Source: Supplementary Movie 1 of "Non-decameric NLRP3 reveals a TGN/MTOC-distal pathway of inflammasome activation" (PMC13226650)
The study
NLRP3 is an innate immune sensor that, once activated, leads to release of inflammatory cytokines and cell death. The authors compare wild-type (WT) NLRP3 with a version lacking exon 3, by live imaging in human macrophage-like cells.

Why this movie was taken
It shows the WT protein. THP-1 NLRP3 knockout cells carry WT NLRP3 tagged with mNeonGreen (green); microtubules are labelled with the live probe SiR-tubulin (magenta). Cells were differentiated with PMA, primed with LPS, and stimulated with nigericin (10 µM in the methods), a potassium-dependent NLRP3 activator, while being imaged on a confocal microscope with a 63x objective. Three stacked panels show the same field: merge (top), microtubules (middle), NLRP3 (bottom). The printed clock runs from 00:00 to 01:30, read here as hours:minutes, with 114 frames, so about 48 s apart. Whether 00:00 is exactly the moment of nigericin addition is not stated. No scale bar is visible in the frames seen.

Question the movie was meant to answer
How does the distribution of WT NLRP3 change over time after nigericin, and how does it relate to the microtubules?

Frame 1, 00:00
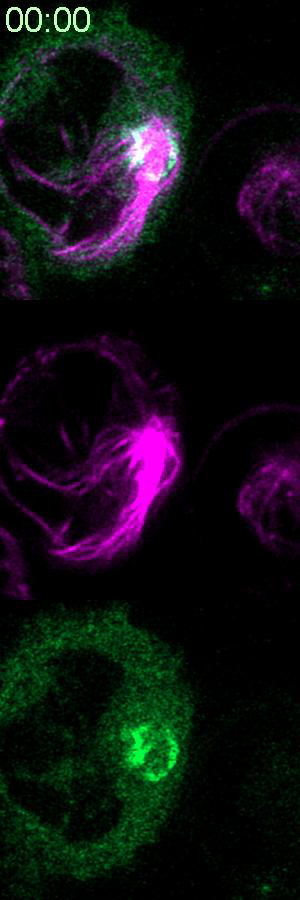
NLRP3 is a cytosolic sensor that potassium loss switches from an inactive to an active state. Nigericin swaps potassium for protons across membranes, so it drains the cell of potassium and also disturbs Golgi and endosomal compartments. Active NLRP3 recruits ASC and caspase-1, which drives IL-1β release and gasdermin D pores. In other work, inactive NLRP3 forms oligomeric cages and binds phosphoinositide-rich membranes through a basic region, and the inflammasome often assembles at the microtubule-organizing centre (MTOC). LPS priming readies the pathway, and the experiment asks where WT NLRP3 goes once triggered.

Here the macrophage holds NLRP3 in two pools. One is diffuse through the cytoplasm and largely excluded from two dark areas, probably nuclear lobes or two nuclei. The other is concentrated in a ring with a brighter patch beside it, right where the microtubules converge, so that site is probably the MTOC. The ring may be NLRP3 on Golgi membranes clustered around the centrosome, though no organelle marker tests this. Microtubules fan out from there, sweeping around and between the dark areas, so the network is intact. No single compact speck is present, so assembly is not evident, but early nigericin effects cannot be excluded. The neighbouring cell has microtubules but little detectable NLRP3.

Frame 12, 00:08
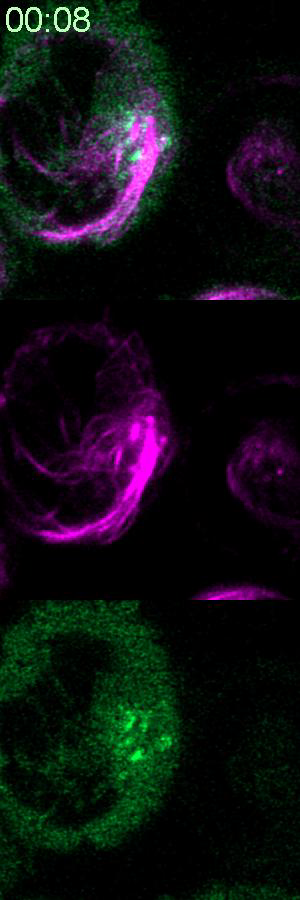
The NLRP3-bearing compartment around the MTOC is breaking up, the first clear change in this cell. The NLRP3 ring holds together for about three minutes, becomes beaded by 00:04, and by 00:08 is a loose cluster of separate puncta still confined to the same region. This fits nigericin's known effect in other work: ion exchange disturbs the trans-Golgi and endosomes, and NLRP3 stays on the resulting PI4P-rich vesicles. That supports the Golgi reading of the ring, though without a membrane marker the puncta could also be small NLRP3 clusters.

The microtubule hub changes later. It stays dense until about 00:05, then thins into distinct bundles by 00:07, while the thick bundle sweeping along the cell's side persists. Microtubules may be losing their focus at the MTOC, but a shift in focal plane could contribute. NLRP3 scattering begins before this thinning, so it probably does not need it. The diffuse pool remains and no single dominant speck has formed, so inflammasome assembly is still not evident.

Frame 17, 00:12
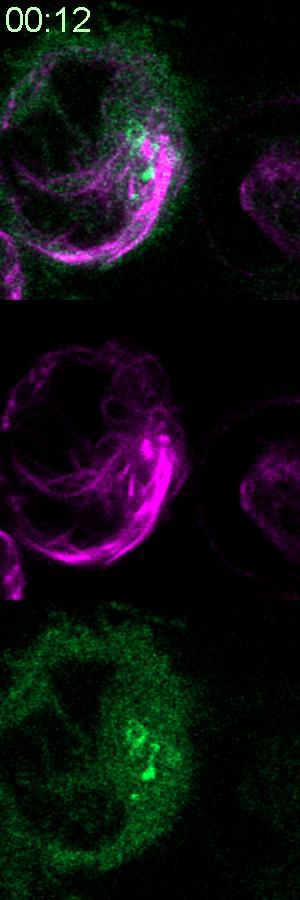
NLRP3 now appears to sit on the rims of swollen vesicles, rather than simply scattering as dots. From about 00:10 the puncta beside the microtubule hub resolve into small hollow outlines, and by 00:12 one clear ring lies at the end of the cluster, with brighter spots strung out below it. A hollow outline suggests protein on a membrane around a lumen, which favours dilated Golgi or endosomal vesicles over solid NLRP3 clusters. Nigericin is known to cause such osmotic swelling through ion exchange, though no membrane marker confirms it here.

Microtubules nearby also begin to curve around rounded, dark spaces by 00:11–00:12, probably pushed aside by enlarging vacuoles. Otherwise the thick side bundle and the fibres crossing the cell persist, so the earlier thinning at the hub has not progressed to network collapse. The brightest NLRP3 spot is still one among several and the diffuse pool remains, so there is no sign yet of a single inflammasome speck.

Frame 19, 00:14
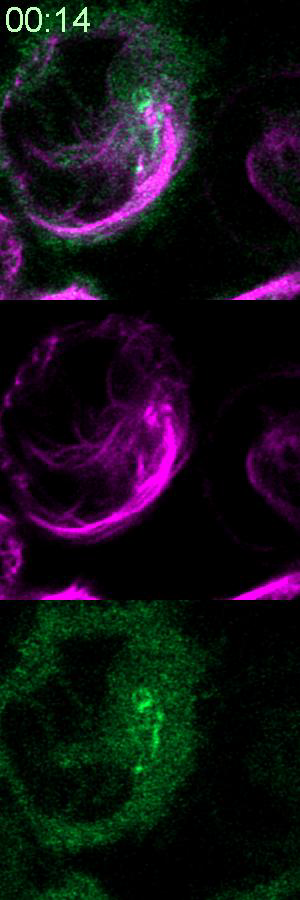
NLRP3 is still being reshaped on dynamic membranes rather than committing to a speck. The brightest spot at 00:12 does not last: by 00:13 its place is taken by a beaded ring around a darker centre, and by 00:14 by a thin, wavy strand, while the ring at the far end of the cluster stays recognisable. An assembled ASC speck would be expected to stay compact, so that spot was more likely a membrane-associated cluster. The strand may be a tubule drawn out of the compartment, or the edge of a swollen vesicle cut at a different level; frames this far apart cannot separate the two.

The strand lies between the microtubule hub and the thick side bundle, roughly parallel to the bundle, which would suit membrane held or pulled along microtubules, but proximity does not show attachment. The microtubule bundles and diffuse NLRP3 pool persist. All the cells shift together at 00:14, so that displacement is a field shift, not migration.

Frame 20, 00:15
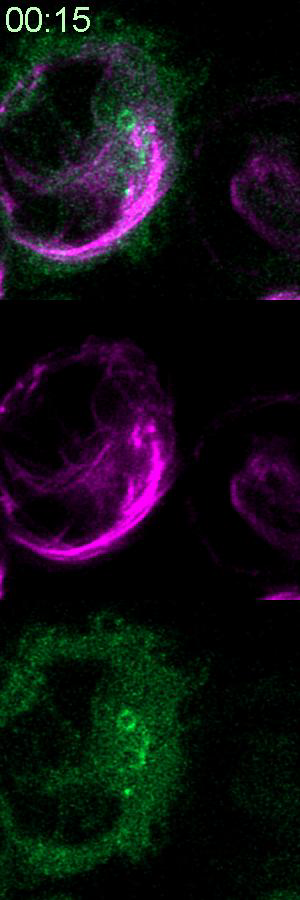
The NLRP3-bearing membranes keep rearranging within minutes, while their most stable element, the ring nearest the microtubule hub, persists with a clear dark lumen. That persistence strengthens the swollen-vesicle reading. The wavy strand of 00:14 is now a broken, beaded arc, with one compact spot separate at its far end. A tubule may have fragmented, or the focal plane may cut the same membranes differently. The spot was already at the strand's end and is no brighter than its neighbours, so it is not evidence of an inflammasome speck.

The cell's surface has meanwhile become active. Its upper margin was a fairly smooth rim with short projections until about 00:11; a hollow loop then appeared at the edge, and by 00:15 loops and thin projections mark it in several places. These are probably ruffles or small blebs, filled or outlined by the diffuse NLRP3 in the cytoplasm, and show that the plasma membrane responds to the stimulus before any speck is visible. The thick side bundle persists. Fibres between the dark areas look less distinct, but focus could explain this, so depolymerization is not shown.

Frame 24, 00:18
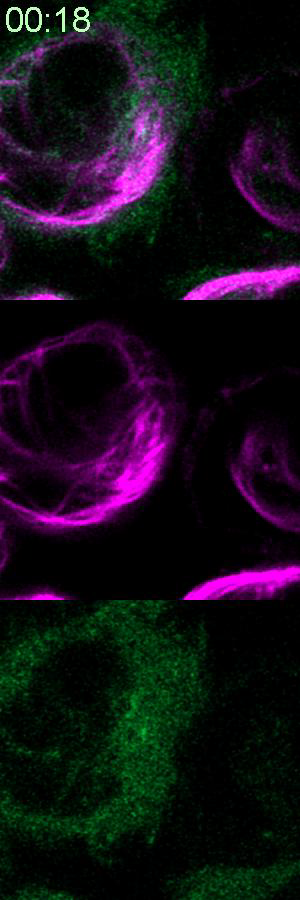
The NLRP3 on perinuclear membranes drops out of view over this interval, leaving mostly the diffuse pool. The ring nearest the microtubule hub survives into 00:16, then gives way to irregular puncta; by 00:17 only a few weak spots remain, and by 00:18 faint patches. NLRP3 may be leaving these membranes, or the vesicles may be dispersing into pieces too small to resolve. However, a change in focal plane is at least as likely: fibres now arch across and around the large dark area, the neighbouring cell's microtubule pattern also changes, and the field keeps shifting. The diffuse NLRP3 persists, so bleaching alone is a poor explanation, and no compact speck replaces the puncta.

Microtubules remain polymerized. The thick side bundle looks splayed into separate fibres, and other fibres curve smoothly around the dark area, now more rounded. That could be a swelling vacuole, but a nucleus cut at another level fits as well. A second NLRP3-expressing cell with a dense microtubule band is moving into view with the field shift.

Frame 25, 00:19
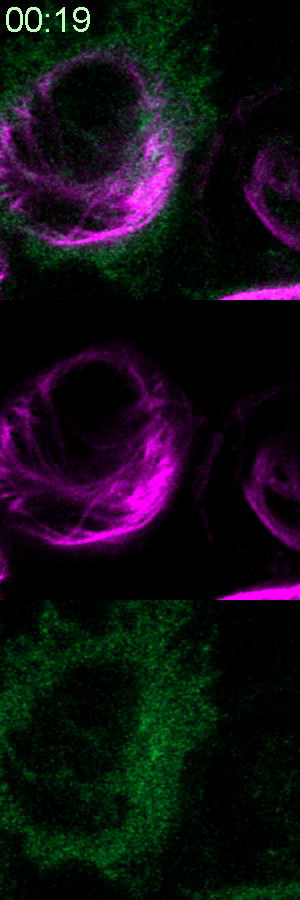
The cell holds its new state: NLRP3 is still almost entirely diffuse, and the perinuclear rings and puncta have not returned. Only a faint, slightly enriched patch remains beside the large dark area, near the thick microtubule bundle, and it keeps its place relative to the cell. This could be residual membrane-bound NLRP3, but it is barely above the diffuse signal. No compact speck has formed, so inflammasome assembly is still not evident. The absence of puncta could mean that NLRP3 has left those membranes, or that they now lie outside the focal plane.

Microtubules remain polymerized as a curved cage around the rounded dark area, with the thick side bundle intact. Diffuse NLRP3 extends well beyond this cage to a ragged cell margin, probably ruffles or short protrusions, so the bulk of the protein is not confined to microtubules. All the cells shift together again, carrying the lower cell back out of view, so this is not migration.

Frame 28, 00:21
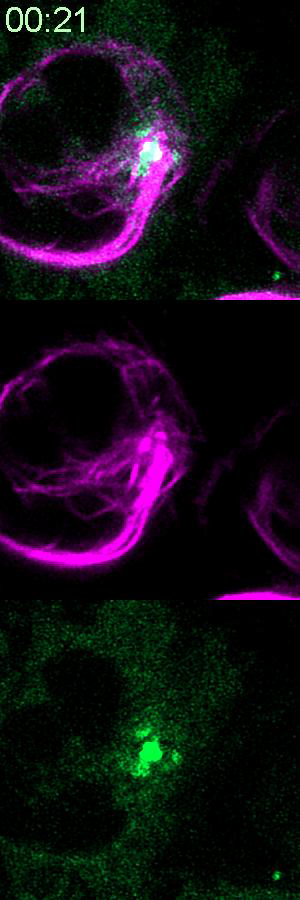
WT NLRP3 gathers into one dominant cluster at the microtubule convergence, the first plausible inflammasome speck, and the cell then abruptly starts to change shape. A small, hollow-looking patch appears there late in minute 00:20, while the microtubule pattern is still much the same. By 00:21 it is a compact, bright core with smaller puncta around it, at the end of the thick side bundle where fibres fan inward, probably the MTOC. In other work, microtubule transport carries NLRP3 to this site, but no such movement is resolved here.

In the same step the diffuse NLRP3 spreads beyond the old ragged margin and dims by roughly 40% in the peripheral cytoplasm, while both dark areas begin to round up and the microtubules rearrange around them. The neighbour's microtubules keep their pattern, so a shift of the whole focal plane is a poor explanation. The cell itself is probably starting to swell. Swelling after gasdermin D pore formation is typical of pyroptosis (PMC5682879), and its start within a minute of the cluster would fit an active inflammasome, although no gasdermin or caspase-1 marker tests this. The cell's change of height could itself bring the hub into view, and the dimming combines recruitment, dilution and possible leakage. Microtubules remain polymerized.

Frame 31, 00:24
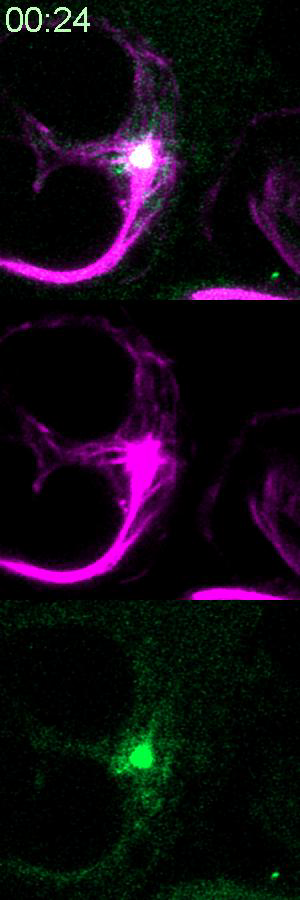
The speck-bearing cell balloons over these three minutes while WT NLRP3 stays in one compact core. Diffuse NLRP3 spreads far past the former margin: on the side away from the dark areas the edge nearly doubles its distance from the hub by 00:23 and then leaves the field, and the peripheral pool keeps dimming, to less than half its 00:20 level. The two dark areas become large, smooth and nearly free of NLRP3, as expected of nuclear lobes rounding up while the cell swells, although large vacuoles are not excluded. The neighbour changes far less, so this is mainly a response of this cell. Such swelling after a speck forms fits gasdermin-driven pyroptosis, and loss of so large a protein would need rupture as well as pores, but dilution into a larger volume cannot be separated from leakage here.

The core's persistence strengthens the inflammasome-speck reading, since earlier bright spots changed form within a minute or two. Looped and punctate NLRP3 still surrounds it, weaker by 00:24, with no merging seen. The core overlaps the densest part of the hub, where the side bundle meets fibres radiating in several directions, so an MTOC location is better supported. Fibres that crossed the lower dark area vanish from view, and those remaining are squeezed into a forked strand between the rounded spaces, so swelling reshapes the array without yet dissolving it.

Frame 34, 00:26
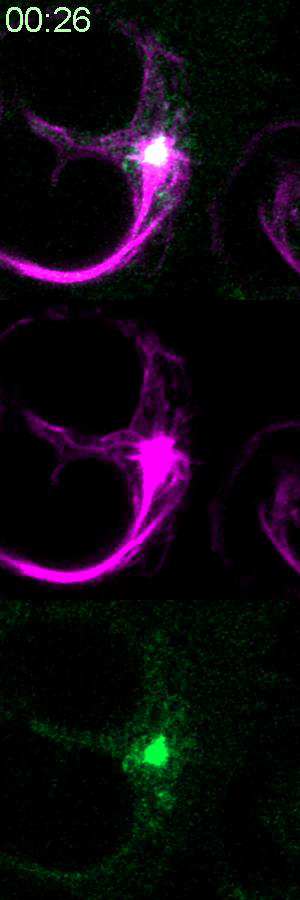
The swollen cell keeps losing its diffuse NLRP3 while the WT NLRP3 core stays docked at the microtubule hub. The peripheral pool dims by roughly another third between 00:24 and 00:26, and the expanded margin lies mostly out of view, as expected of continued dilution or leakage in a dying cell. The core stays single and compact about five minutes after it appeared, and keeps its place on the hub while all the cells shift together. Its bright area is steady, so it is not visibly growing as the diffuse pool falls, although saturation hides changes in its content.

The surrounding halo has not been fully consumed. A small looped patch stays beside the core and weaker patches persist along the side bundle, probably NLRP3 still on membranes, with no visible merging. Faint NLRP3 also follows the cytoplasmic strand between the dark areas.

Microtubules bend without collapsing: the side bundle separates more clearly into two strands near the hub, and a thin fibre bows out at the cell's edge. The forked strand's free prong thins and curls, through shrinkage, bending or a slight focus change. The speck therefore coincides with a polymerized network, but this does not show dependence on it.

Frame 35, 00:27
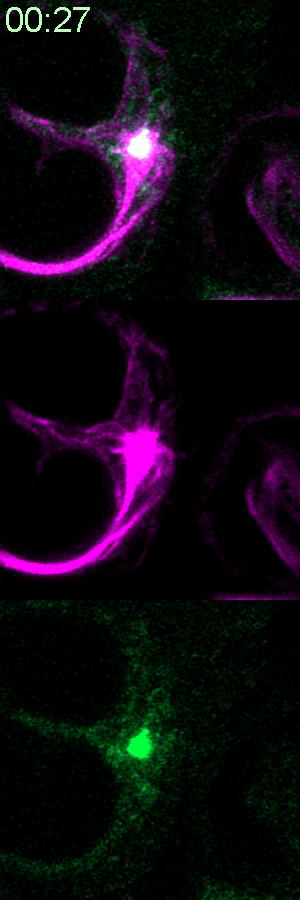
The system is holding its state: WT NLRP3 remains a single compact core at the microtubule hub, now about six minutes after it appeared. Core and hub keep the same relationship while all the cells shift together, as expected if the assembly is anchored at the MTOC, although one more minute adds little to the case for an inflammasome speck.

The looped NLRP3 patch beside the core is harder to pick out at 00:27, leaving a grainy halo. Its NLRP3 may have joined the core or dispersed, but a patch this dim could also be lost to noise or a slight focus change, and no merging is seen. Diffuse NLRP3 still fills the strand between the dark areas, so recruitment is incomplete.

Microtubules keep their two-stranded side bundle and short fibres radiating from the hub. Only the forked strand's free prong fades further, which could be local shrinkage or the fibre leaving focus, not general depolymerization.

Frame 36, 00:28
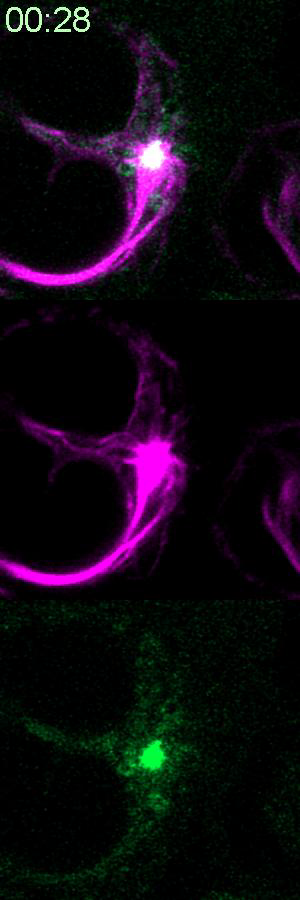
The system is still holding its state: WT NLRP3 remains one compact core on the microtubule hub, about seven minutes after it appeared, and core and hub again move as a unit when all the cells shift together. That fits an assembly held at the MTOC, but shared drift of the whole field cannot test the attachment.

Small looped NLRP3 patches are discernible again beside the core and along the side bundle. The fading at 00:27 was therefore probably noise or focus rather than NLRP3 joining the core, and some of the protein probably remains on vesicle membranes that have not merged with it. The weak diffuse pool also persists between the dark areas.

Microtubules stay polymerized, with short fibres radiating from the hub. The side bundle's two strands are slightly better separated, and the forked strand's free prong is still present, which argues against its progressive shrinkage. These small differences fit fibre bending or a slight focus change.

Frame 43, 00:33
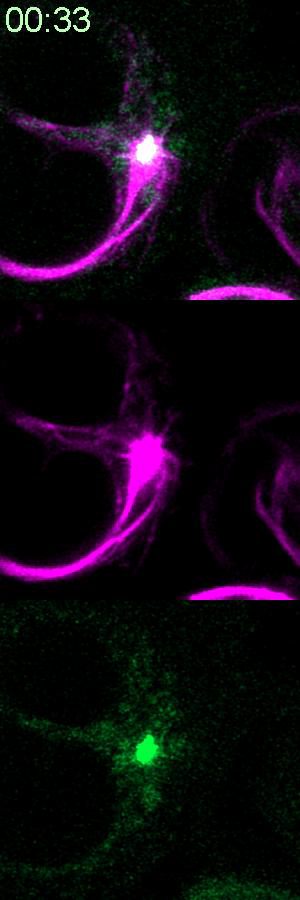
WT NLRP3 stays in one compact core on the microtubule hub, now about twelve minutes after it appeared, while the rest of the swollen cell grows poorer in NLRP3. That durability, far beyond the lifetime of the earlier puncta, favours a stable inflammasome-like speck over a passing vesicle cluster, though its activity remains untested. The core's bright area does not enlarge and shrinks slightly, but saturation hides changes in its NLRP3 content. The grainy halo and some NLRP3 in the strand between the dark areas persist, so assembly has not cleared the cell of NLRP3.

A field shift brings back the edge of the lower NLRP3-expressing cell, with diffuse protein beside a dense microtubule band. Its NLRP3 is as bright as at 00:24, whereas the speck-bearing cell's peripheral pool has halved over the same time. Bleaching therefore cannot explain that loss, and dilution by swelling or leakage is more likely. No speck appears in the visible sliver, but most of that cell is out of view.

The hub keeps its short radiating fibres and two-stranded side bundle, so the speck continues to coexist with polymerized microtubules. The forked strand's free prong dims but is still faintly traceable, and fine fibres above the hub dim too, through slight defocus or local shrinkage.

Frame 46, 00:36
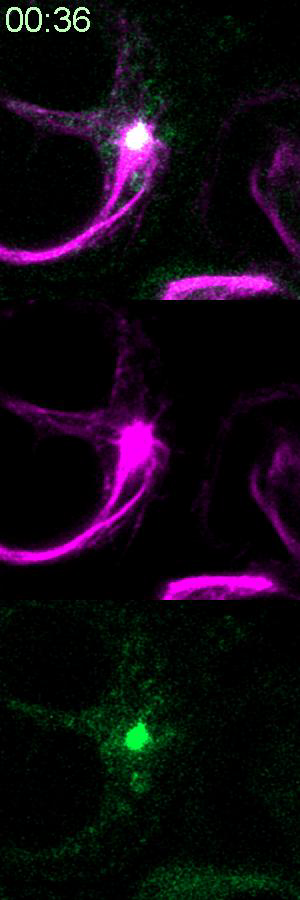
WT NLRP3 remains one compact core on the microtubule hub, now about fifteen minutes after it appeared, and the ballooned cell around it seems to be collapsing back. Its faint outer margin, out of view through the late 00:20s, is again visible by 00:36 as a ragged, NLRP3-positive edge nearer the core. The swollen region has probably deflated, as a leaky cell would, although parts of it may simply have become too dim to detect. The core gives no sign of dispersing or splitting and keeps its place on the hub as all the cells shift together.

NLRP3 outside the core remains easy to resolve at one site. The weak patch between the two strands of the side bundle appears at 00:36 as a small cluster with a hint of a loop, probably NLRP3 on a residual vesicle. It stays separate from the core, so there is no evidence that it is feeding assembly.

Microtubules keep their radiating hub fibres and split side bundle, with no general depolymerization. More of the lower cell enters view, showing undimmed diffuse NLRP3 and no speck in the visible part.

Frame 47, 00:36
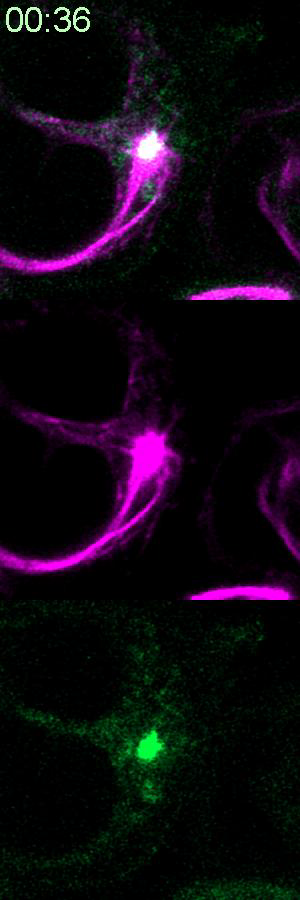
The system did not visibly change over this single step of under a minute. WT NLRP3 remains one compact core on the microtubule hub, and the cells shift together again, so the displacement is not migration or transport of the core.

The small NLRP3 cluster between the two strands of the side bundle reappears at the same distance from the core, still with a hint of a loop. Its return in the same place makes it more likely to be a real residual structure, probably a vesicle, than noise. It has neither approached nor merged with the core, so there is still no evidence that it feeds assembly, though one step is too short to rule out slow delivery.

Microtubules keep the same arrangement, with short fibres radiating from the hub and the two strands meeting at the same point along the side bundle, so the network around the speck is mechanically stable on this timescale.

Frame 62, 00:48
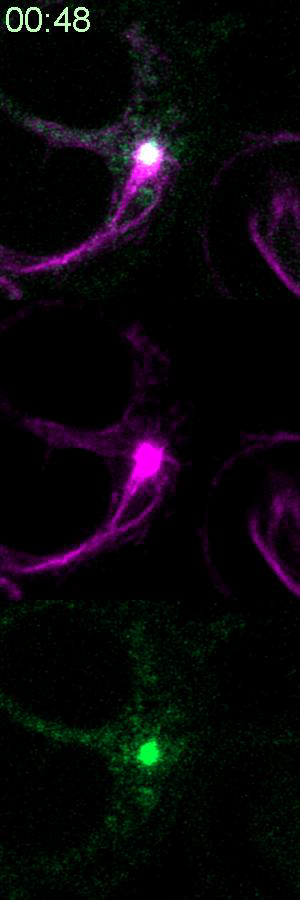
The speck-bearing cell's microtubule array is now wasting away, while WT NLRP3 remains a single compact core at the hub about 27 minutes after it appeared. The side bundle thins and dims by about a third, the hub's dense area shrinks, and the fibres in the cytoplasmic strand give way to a grainier haze. The neighbour's microtubules stay within about a tenth of their brightness, with its peripheral fibres forming a more continuous arc, so bleaching is a poor explanation. Partial loss of microtubules in the dying cell is more likely, though local probe loss could contribute.

The core becomes rounder and its bright area falls by about a fifth, through compaction, slow loss of NLRP3 or bleaching. The small NLRP3 patch between the two side-bundle strands is still separate from the core and fainter at 00:48, so a residual membrane pool probably persists without visible merging. The cell's margin stays collapsed and its peripheral NLRP3 weak and steady, so the earlier swelling does not resume. The speck outlasts this modest weakening of the array, which does not show independence from microtubules.

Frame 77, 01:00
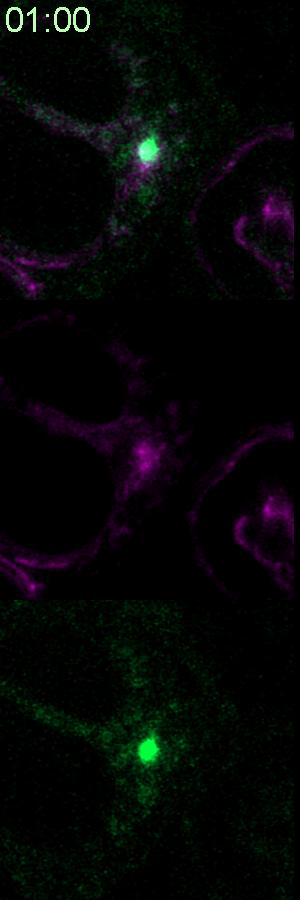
The microtubule array around the speck is now being lost, while the WT NLRP3 core outlives it, compact and in place about 39 minutes after it appeared. The hub and split side bundle weaken slowly until about 00:54, then dissolve quickly: by 00:59 the bundle near the hub is a grainy haze, and by 01:00 only a dim patch underlies the core. Continued integrity of the core therefore probably does not need a dense array, although its assembly might have.

The neighbour's microtubules remain bright, so uniform bleaching is a poor explanation. Depolymerization late in cell death fits the earlier swelling; in nigericin-treated THP-1 cells, those with ASC specks also lose centrosomal pericentrin, and a caspase inhibitor prevents this (PMC11310477). Probe loss from a leaky cell or local defocus could contribute. Some fibres persist along the lower margin. A weak NLRP3 pool remains in the strand and around the core. This is a residue left after the main loss of diffuse NLRP3 around the swelling, probably bound or trapped protein, so its presence does not argue against lysis.

The neighbour's straight bundle curls into a hook around a dark space between 00:54 and 00:56. With little detectable NLRP3 there, nigericin may remodel microtubules independently of a speck.

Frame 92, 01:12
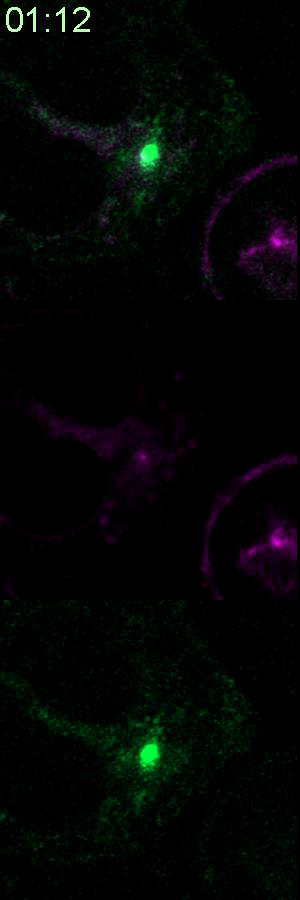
The speck-bearing cell has now lost almost all its resolvable microtubules, while the WT NLRP3 core persists, compact and in place about 51 minutes after it appeared. The hub dims and shrinks until about 01:07, leaving a small tubulin spot beside the core, possibly the centrosome. The lower-margin fibres that survived at 01:00 fade by 01:08–01:10, so the loss reaches the periphery. What remains in the cytoplasmic strand is haze, perhaps unpolymerized tubulin. This strengthens the view that the core's maintenance does not need a dense array.

The neighbour's peripheral microtubules instead form a brighter, smoother arc, arguing against bleaching alone, though local probe loss or defocus remains possible. Its hook gradually collapses toward a bright focus, continuing a rearrangement without a visible speck.

From about 01:04, weak NLRP3 outlines a broad, rounded region beyond the core. Its edge lies at or only slightly beyond that of the previous half hour and well inside the ballooned margin of the 00:20s, so this is probably the shell of the already swollen and collapsed cell seen more clearly, not fresh swelling. The NLRP3 left there is a small remainder of the original pool, as expected if most soluble protein has been diluted or lost.

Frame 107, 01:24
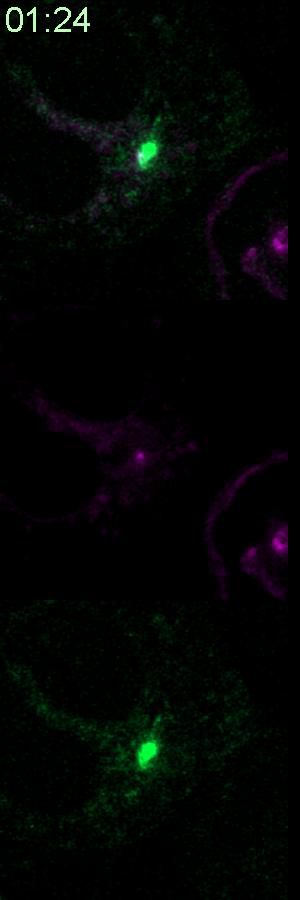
The speck-bearing cell has settled into a late, mostly static state: WT NLRP3 remains one compact core about 63 minutes after it appeared, with no microtubule array regrowing around it. The core slowly lengthens, from about 1.4 to 1.8 times as long as wide, without splitting; the assembly may be deforming as its surroundings collapse, or turning relative to the focal plane. The small tubulin spot persists at the core's edge throughout, toward one end of the long axis, and is distinct by 01:23. A lasting focus here strengthens the centrosome reading and suggests that the speck sits against the MTOC rather than engulfing it, although a stable microtubule remnant would look similar. The surrounding tubulin stays hazy. The weak residual NLRP3 and its rounded outline do not expand, so the cell behaves like a spent, already leaky remnant.

The neighbour's tubulin keeps rearranging. By 01:15 its inner structure has separated into a bright focus and a smaller, looped clump, so the earlier collapse did not end in a single focus. Its smooth peripheral arc becomes repeatedly kinked and uneven, probably as the cell edge or cortical bundle bends; the local dimming at 01:20 is reversed by 01:23, so it does not show depolymerization.

